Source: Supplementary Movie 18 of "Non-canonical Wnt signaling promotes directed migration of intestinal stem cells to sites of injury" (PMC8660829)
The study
The authors dissect intestines from adult female Drosophila, keep them alive in culture and film intestinal stem cells (ISCs), asking how signals from other gut cells affect ISC behaviour with and without tissue damage.

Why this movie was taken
It tests whether changing one protein in a different cell type affects ISCs. Otk, a cell-surface protein (orthologue of mammalian PTK7), is overexpressed only in enteroendocrine cells, the secretory cells of the gut, using prospero-Gal4. The gut is apparently not infected or wounded (inferred from the text; this movie's own description was not available). ISCs are detected with miranda-GFP, shown in greyscale. Single panel, posterior midgut. Coloured dots and lines are added tracks, one colour per tracked cell, following the edge of a protrusion or, in a cell without one, the most distal part of the cell cortex; not every cell is tracked. One frame every 10 min; the printed clock (hours:minutes:seconds) runs from 00:00:00 to 02:30:00. No scale bar; similar movies in the set are 81 µm wide, but this is not confirmed here.

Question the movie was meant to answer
What do the shape and position of ISCs do over 2.5 h when enteroendocrine cells overexpress Otk?

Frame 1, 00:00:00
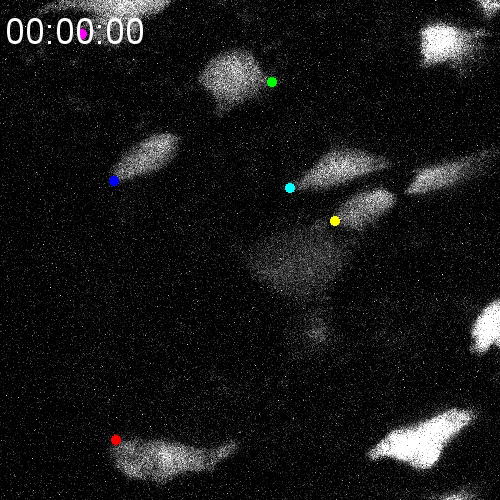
Intestinal stem cells (ISCs) lie scattered along the base of the posterior midgut epithelium, close to the basement membrane and visceral muscle, wedged beneath the large absorptive enterocytes. They divide to renew themselves and to supply new enterocytes and enteroendocrine cells, and they adjust to signals from both kinds of neighbour. Here only the ISCs are visible, through miranda-GFP; the enterocytes and the enteroendocrine cells that overexpress Otk occupy the dark spaces. Because prospero-Gal4 drives Otk outside the ISCs, a change in ISC behaviour would point to communication between cells. Otk/PTK7 acts in Wnt-related and motility pathways in other tissues, but how it might reach ISCs cannot be seen here.

At time zero the ISCs are separate and varied in shape. Several are spindles with tapered ends, including three close neighbours with roughly parallel long axes; one tracked cell extends a narrow process from its body, another is compact with short points, and a very bright untracked cell is angular. The tapered ends could be protrusions already formed under Otk, or the ordinary resting shape of ISCs squeezed between enterocytes. The faint, broad cell is probably out of focus or low in reporter. One frame cannot show motility; that requires the tips or cell bodies to move.

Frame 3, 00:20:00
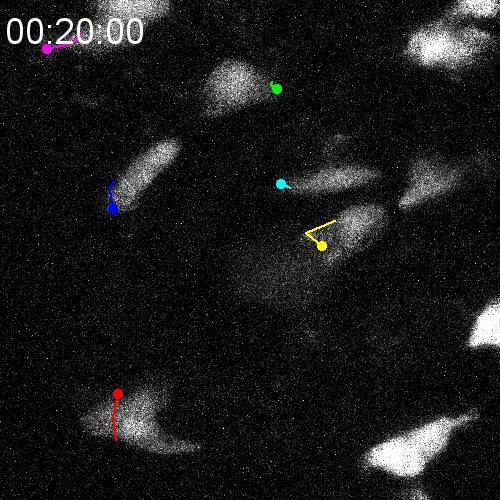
Within 20 minutes these ISCs are remodelling their shape, and one is already translocating. In the tracked cell with the narrow process, the body swings away from its starting position and spreads into blunt lobes, carrying the whole miranda-GFP signal about 8 µm if the field is 81 µm wide. The narrow process trails as a curved tail whose tip follows by about 6 µm, so the cell is not merely stretching. This fits actin-driven protrusion at the front with the rear being drawn in, though neither actin nor myosin is labelled.

Other ISCs respond unevenly: a separate spindle elongates into a rod, one member of the parallel group sends its tracked edge outward and then redirects it, another flares from a spindle into a triangle, and the very bright angular cell draws out a thin process. The rounded cell changes little beyond a small shift. Muscle contraction or drift could explain small common displacements, but not cells moving in opposite directions while changing shape; local tissue deformation or focus shifts could still contribute. Such activity without apparent damage is consistent with an enteroendocrine Otk signal, but a control gut is needed.

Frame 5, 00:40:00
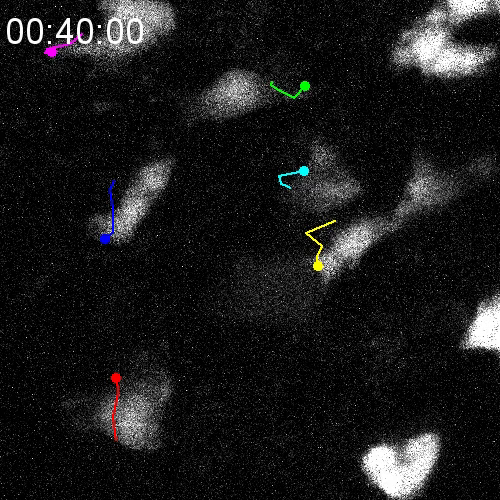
ISCs keep cycling between extending, redirecting and withdrawing protrusions, and the rod-shaped ISC now makes the clearest move. Its leading end advances and splits into small lobes while its rear follows, so the whole cell slides along its axis, by about 3–5 µm in 20 minutes if the field is 81 µm wide. That fits protrusion at the front coupled to rear contraction, probably by actomyosin.

The ISC with the curved tail draws it in completely while its opposite edge creeps forward. Its body barely shifts, so its earlier travel has slowed and the retraction is mostly a shape change. In the parallel group, one spindle loses its tapered end and broadens into a dim, branched form, perhaps partly by leaving focus. Its neighbour elongates until it seems to touch the next ISC, though overlap would look the same. The previously quiet rounded ISC now sends out a faint process.

A very bright untracked ISC, or two that touch, spreads a curved arm around a dark space that may hold an unlabelled cell. The bright angular ISC exchanges its thin process for two blunt lobes; without prior rounding, this suggests remodelling more than division.

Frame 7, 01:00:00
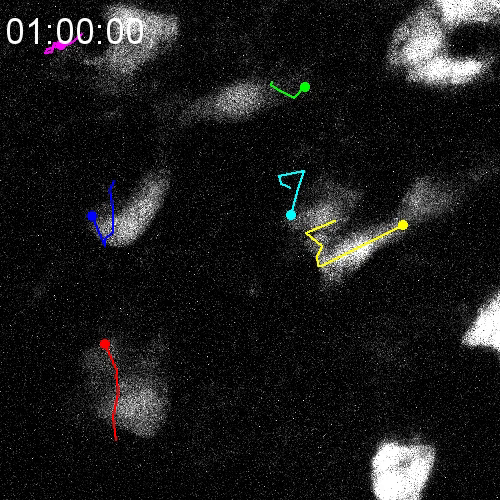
The ISCs keep remodelling, but over these 20 minutes they mostly redirect protrusions rather than travel. The rod-shaped ISC first smooths its split front, then bends and pushes a new faint lobe out sideways. Its old front has stalled while its rear still draws in by about 2 µm, as expected if actin assembly moves to a new part of the cortex. A very faint strand also appears between its rear and the tapering process of the formerly rounded ISC, but which cell makes it cannot be told.

The dim branched ISC withdraws one arm and extends toward its elongated neighbour, shifting its signal that way until the two adjoin. That neighbour thins along its axis and still reaches the next ISC, though contact remains unproven; its long track segment marks a switch to the opposite tip, not a cell movement. The ISC that had drawn in its curved tail loses a side process as it spreads a broad, faint front several micrometres ahead of its slower body.

The faint, broad cell beside the elongated ISC, which had been dimming, is gone by 00:50. It most likely left the focal plane, although loss of the reporter or of the cell is possible. The bright angular ISC merges its two lobes into one compact body, which further weakens the case that they were a division. Neighbours acting in different directions argue against simple drift, but not for Otk specifically.

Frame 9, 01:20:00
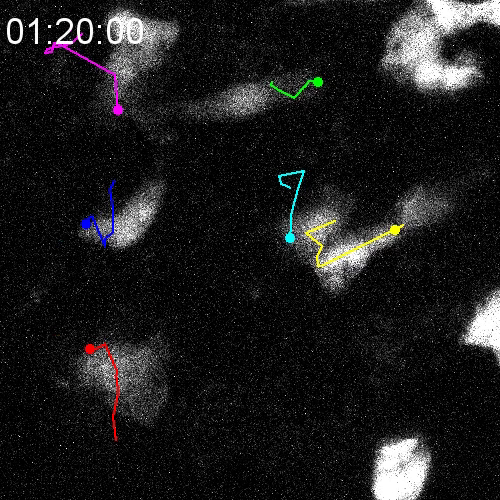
The ISC that had spread a broad front now moves its contents into it, the step that can turn a protrusion into cell movement. Its leading edge stops advancing and turns sideways, flaring briefly before tightening; the strongest miranda-GFP shifts from the old body into this lobe while the rear dims and draws in by about 2 µm. Because the rear moves so little, this is partial translocation, and a tilt out of focus could exaggerate it.

Another ISC switches polarity: it gives up its earlier lateral process and extends a new one toward the tapering tail of the formerly rounded ISC, now a spindle, by roughly 6 µm in 10 minutes if the field is 81 µm wide. The spindle lengthens too, but mainly at its far end, and contact is not resolved.

The rod-shaped ISC keeps and fills its side lobe as its opposite end shortens, so its stall was a change of direction. The elongated ISC slightly withdraws the tip reaching its neighbour and broadens at its other end, suggesting any contact was not a firm anchor.

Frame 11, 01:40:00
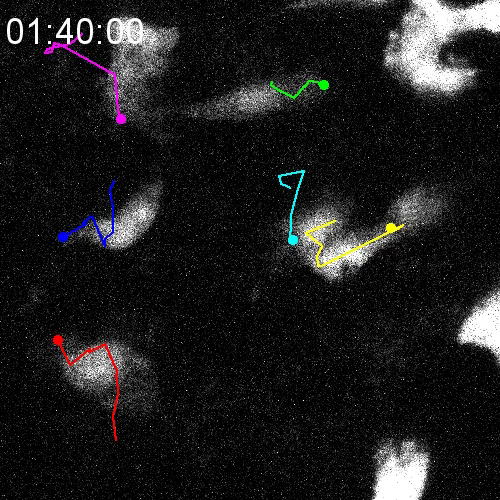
The ISC that had filled its broad front now translocates more convincingly. Its front resumes advancing, by roughly 4 µm if the field is 81 µm wide, while miranda-GFP concentrates in a compact forward body and the old rear fades and draws in slightly. It then sends a faint process off at a new angle, so the front is still being re-aimed; sinking of the rear out of focus could exaggerate the shift.

The rod-shaped ISC sharpens its side lobe into a tapered process and extends it by about 4 µm, but its body and opposite end stay put. Protrusion therefore need not lead to movement, probably because adhesion or weak rear contraction holds the body.

The elongated ISC retracts the pointed lobe at its broad end while the tip near its neighbour withdraws only slightly. That neighbour, the third of the original parallel group, loses most of its long outer tail and becomes more compact. The ISC reaching toward the spindle slows to about 1.5 µm in 20 minutes while the spindle's tail holds its position, leaving a narrow dim gap, so contact is still unproven.

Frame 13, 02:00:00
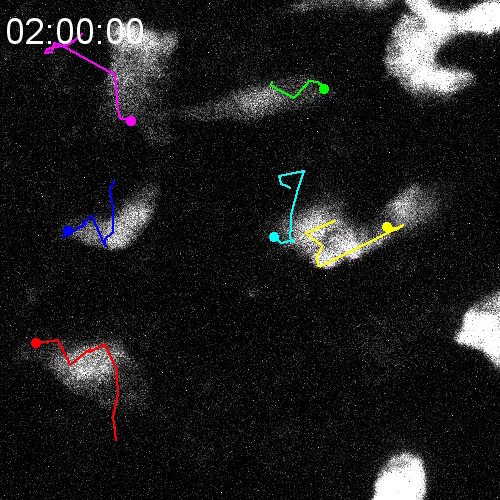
The tracked ISCs now mostly trim or re-aim protrusions, while the ISC that was already translocating keeps going. Its faint process follows the new angle, extending about 1 µm in the first 10 minutes and 2.5 µm in the next (if the field is 81 µm wide). Its miranda-GFP-rich body follows by about 2 µm and the dim rear shrinks, so front and rear still appear coupled.

The rod-shaped ISC pulls its side process back by about 1 µm and broadens it, suggesting that the protrusion was exploratory and never gained enough grip to move the body. The branched ISC switches direction, sending a faint lobe about 3 µm away from its elongated neighbour, which shortens both its pointed lobe and opposite tip. The ISC that had reached toward the spindle adds little length but fills its process with more miranda-GFP, as if cytoplasm were following the front; a rise into focus could add to this.

The very bright angular ISC, now partly out of the field, retracts a two-pronged end into a smooth dome, probably through cortical contraction. The spindle hardly changes, so activity remains cell-specific, and Otk's contribution still needs a control.

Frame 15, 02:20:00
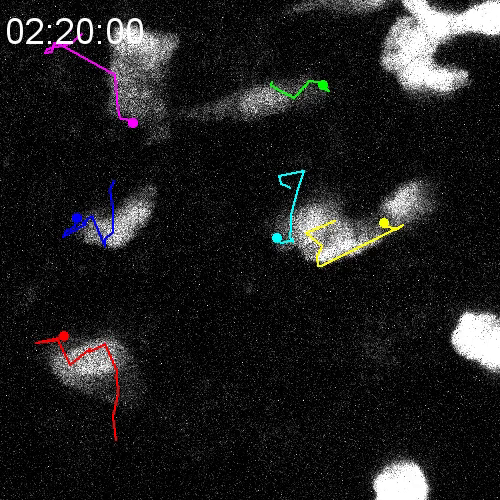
The tracked ISCs are now mainly pulling protrusions in. The ISC that had been translocating withdraws its faint leading process by about 4.5 µm (if the field is 81 µm wide) within the first 10 minutes, then holds its edge still. Its miranda-GFP-rich body stays nearly in place and rounds up, so movement has paused. That process therefore behaved as a reversible probe, and the front-to-rear coupling I described was temporary. Loss of adhesion at the tip, followed by cortical contraction, could explain so fast a withdrawal.

The rod-shaped ISC also draws its side process back, by about 2.5 µm over both steps, which supports the idea that it never gained a firm grip. A very bright untracked ISC at the field edge loses an angular extension and becomes more compact, though part of it lies out of view.

The spindle's tip advances about 1 µm and returns, while the elongated ISC and its branched neighbour barely change. Any Otk-driven movement here is therefore intermittent, not continuous.

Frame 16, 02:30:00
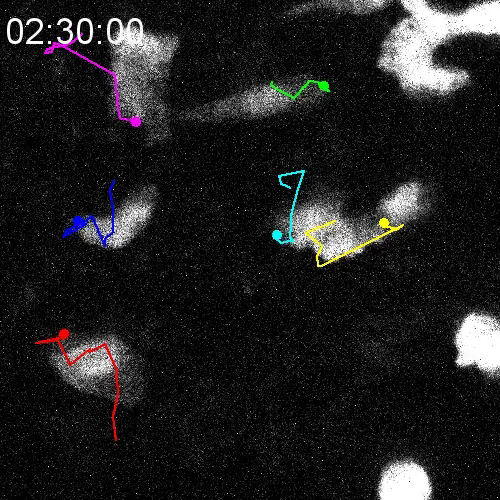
The tracked ISCs are nearly still in these last 10 minutes: their marked edges move by about 0.6 µm or less if the field is 81 µm wide. The ISC that had been translocating neither re-extends its leading process nor advances its body, so its pause continues. The rod-shaped ISC likewise keeps its side process withdrawn.

The clearest activity is in the very bright untracked ISC at the field edge, which had just become compact and now pushes out a short, blunt spur of roughly 1 µm. Local actin assembly probably drives it, so rounding up did not end this cell's protrusive activity, although tissue shift could account for the body's slight displacement.

Over 2.5 h, these ISCs extended, redirected and withdrew protrusions. One relocated by about 19 µm in stop-start steps on a fairly constant heading, others shifted less, and no division was clear. Such activity in an apparently undamaged gut is compatible with enteroendocrine Otk stimulating ISCs; only comparison with control guts can establish that.

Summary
ISCs lie at the base of the midgut epithelium among enterocytes and enteroendocrine cells, and they respond to signals from both. Here their miranda-GFP shapes changed throughout, probably through actin-driven protrusion and actomyosin retraction. At 00:00 most were spindles or compact cells. By 00:40 they were splitting, redirecting or withdrawing lobes. The rod-shaped ISC moved mainly before 00:40, then probed sideways with little further advance.

The ISC that began with a narrow process moved about 8 µm in the first 20 minutes (if the field is 81 µm wide), slowed as it drew the process in, then filled a new front (01:20) and moved on until about 02:00. It ended about 19 µm from its start, no longer overlapping it, along a path of about 23 µm: stop-start movement on a fairly constant heading. The compact ISC became a spindle roughly twice as long and shifted about 6 µm. From 02:20 the tracked protrusions were mostly withdrawn, and by 02:30 the tracked cells were nearly still. Muscle relaxation, fading culture health or chance could explain this quieting. No division was clear.

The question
With Otk overexpressed in enteroendocrine cells, ISCs extend and withdraw protrusions, and some relocate. Frames 00:00, 00:40 and 01:20 show the shape changes. Frames 00:00 and 02:00 show the clearest relocation, and 02:20–02:30 the pause. Several other ISCs shifted by about 6–12 µm, largely in a shared direction, but the dim tissue background stayed within about 1 µm and the most displaced ISC went the opposite way, so sideways drift does not explain the movement; local deformation and focus changes still could add to it. In the same study's uninfected homeostasis movie (Supplementary Movie 1, a different reporter), four ISC bodies shifted only about 1–3 µm in 2.5 h. The movie therefore answers partly: these ISCs are far more motile than that undamaged example, as expected if Otk on enteroendocrine cells stimulates them, but it is one gut and not a matched control, and enteroendocrine cells are unlabelled.

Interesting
1. A very bright, untracked ISC, or touching ISCs, forms a hook around a dark space from 00:40 to 02:30. It might embrace an enteroendocrine cell expressing Otk. The shape is clear, but the contact is a guess. Labelling Prospero cells and ISC membranes in 3D would test it.

2. The branched and elongated ISCs, separate at 00:00, adjoin by 01:00 and remain close at 02:30, with a third ISC nearby that loses its outer tail and becomes compact. They could be gathering at a local cue or adhering to one another. I am moderately sure of the closeness, but overlap in depth is possible. Membrane markers, 3D imaging and cadherin knockdown in ISCs could separate these.

3. The very bright angular ISC becomes two-lobed (00:40), compact (01:00), two-pronged (01:40) and smoothly domed (02:00–02:30). It could be losing adhesion or approaching mitosis; confidence in either is low, since much of it ends outside the field. Longer filming with histone and integrin markers would tell.

